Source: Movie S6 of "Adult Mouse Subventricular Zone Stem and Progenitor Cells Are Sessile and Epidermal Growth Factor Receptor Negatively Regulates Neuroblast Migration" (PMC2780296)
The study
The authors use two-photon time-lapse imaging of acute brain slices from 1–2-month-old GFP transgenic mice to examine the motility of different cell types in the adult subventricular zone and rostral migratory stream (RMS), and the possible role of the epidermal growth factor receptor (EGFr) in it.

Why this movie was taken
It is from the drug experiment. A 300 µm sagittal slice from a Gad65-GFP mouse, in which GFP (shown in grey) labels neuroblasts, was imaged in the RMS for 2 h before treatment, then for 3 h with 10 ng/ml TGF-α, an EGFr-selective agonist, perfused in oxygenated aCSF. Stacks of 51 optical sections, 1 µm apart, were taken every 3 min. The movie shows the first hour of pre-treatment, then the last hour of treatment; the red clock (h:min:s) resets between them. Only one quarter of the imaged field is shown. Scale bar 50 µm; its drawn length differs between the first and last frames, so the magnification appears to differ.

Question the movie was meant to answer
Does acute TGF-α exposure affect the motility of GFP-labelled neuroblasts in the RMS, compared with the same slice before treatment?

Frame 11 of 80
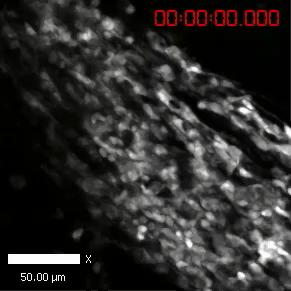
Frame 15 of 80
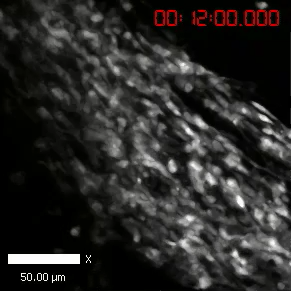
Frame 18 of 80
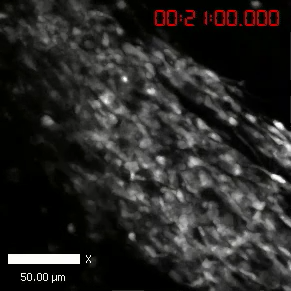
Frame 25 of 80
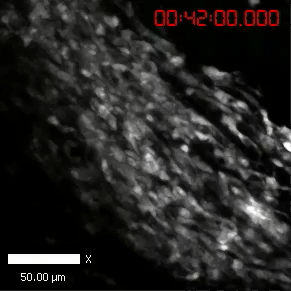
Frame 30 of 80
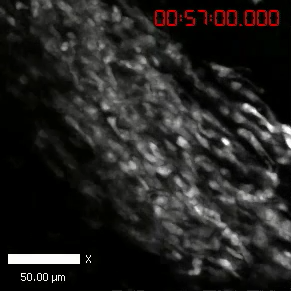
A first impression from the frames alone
Neighbour exchange among neuroblasts is much lower in the TGF-α hour, and is already low when that hour opens. Seen: before treatment, core somata are hard to match after two or three 3-minute steps. In the treated hour, clusters, gaps and single somata stay recognisable for tens of minutes. The earlier drift-corrected measurement gave 41-54% of soma-sized patches retained over 9 minutes, against 73-78% in TGF-α. Inference: EGFr activation may reduce the moving fraction or lengthen pauses. There is no vehicle slice here, about three hours go unseen, and baseline focus drift could exaggerate the contrast, so slice ageing remains a live cause.

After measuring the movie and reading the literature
Fewer neuroblasts trade places in TGF-alpha hour
In one brain slice, young neurons of the migratory stream change places far less in the fifth hour, under TGF-alpha, than in the first, which is the paper's own result; one untreated slice also quietens over 3.5 hours, so this movie alone cannot credit the drug.

What cannot be tested comes first: the movie has no vehicle slice, no inhibitor, no washout and none of the hours between, and only projected images rather than the stacks. It is one slice.

What is seen is clear. In the untreated hour most somata are replaced by others within a few frames; in the last TGF-α hour most stay, while a few still travel (overlays). After removal of local shift, 41% of soma-sized patches are in place after 9 minutes before treatment and 76% in TGF-α. All 17 treated frame pairs exceed all 18 untreated pairs. A stricter version gives 33% against 71%, with 8-21% for unrelated images. The contrast survives block matching, native pixel scale and coarser bands. Retention is already high when the treated hour opens and rises slightly more. Focus or view drift is present in the untreated hour, since an off-stream cell fades, but turnover was high before it faded.

The cause is inferred. I used the paper's untreated movies as time controls. One of three, Movie S2, quietens over 3.5 hours: 47% to 72% in its core and 63% to 80% in its upper stream, while patches beside the stream stay at 100% and image quality is constant. That is 25 points in the core against 35 in the drug movie. Movie S4 rises weakly, but so does its small static control, and Movie S1 is at ceiling, so neither counts. An untreated slice can therefore slow, and this movie alone cannot assign its drop to EGFr.

The source paper supplies the attribution. This is its central drug experiment: motile cells fell from 50.9% to 29.8% in TGF-α, whereas aCSF slices kept 98.5±12.9% of first-hour motility. Figure 6H plots both, with controls unchanged. Average speed and path pattern did not change, which favours fewer movers over slower ones, though I could not separate these. Much of the control the reader asked for therefore exists, except inhibitor and washout.

I put 0.9 on a smaller moving fraction in the treated hour and 0.6 on TGF-α causing most of it here; the second rests on the published controls rather than on this movie. The S2 result is a caution from one slice of another mouse line, perfused faster, and does not refute those controls. The main finding is the paper's stated result, so nothing in it is new.

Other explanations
1. Slice ageing as main cause here (0.27). For: S2 slows without drug, core 47 to 72%, at constant brightness, noise and contrast, with off-stream patches 100% at both times (6-9 per frame). Against: published aCSF controls show little loss; S2 rises by 25 points against 35 here; S2 is 1 Mash1-GFP slice, the only one imaged for that line, with aCSF perfusion at 0.5-1.0 rather than 0.2-0.5 ml/min.
2. Focus or view drift as main cause (0.06). For: fading spot. Against: high turnover while it was stable; shift removal leaves 41 vs 76%.
3. Magnification or display (0.02). The contrast holds at both scales and in coarse bands.
4. Longer pauses rather than fewer movers: not separable. The paper reports unchanged average speed, distances and motility pattern (40 control and 39 TGF-α cells).
The remaining 0.05 is left for causes not considered.

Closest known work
PMC2780296 (opened): the source. Same slice, hours and direction, with the aCSF control; differs only in counting cells rather than image retention. Nothing of the main finding is left as new. Only the untreated slowing in S2, 1 slice, is not in the passages read.
PMC3460866 (opened, passages): EGF infusion for days reduces RMS neuroblasts and expands Olig2+ cells; no live motility in passages read.
PMC4324876 (opened, passages): eCB, BDNF and FGFR drugs change neuroblast migration in RMS slices imaged 3 h; not EGFr in passages read.
PMC7556871 (opened, passages): falling ATP sends RMS neuroblasts into the stationary phase; a possible, untested route to slice slowing.

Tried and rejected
Repeated frames: none within either hour. Scale change, sharpness: contrast stays. Focus drift as sole cause: rejected by the early stable spot. Regional shift: removed, 41 vs 76%. S2 brightness, noise, contrast: flat; S2 registration: off-stream cells retained; its frame-66 jump excluded from the counts. S4 as a second time control: withdrawn, because the rise is small and its static control rises too. S1: at ceiling, with focus changes near frames 19-21, and its off-stream retention falls from 90 to 84%.

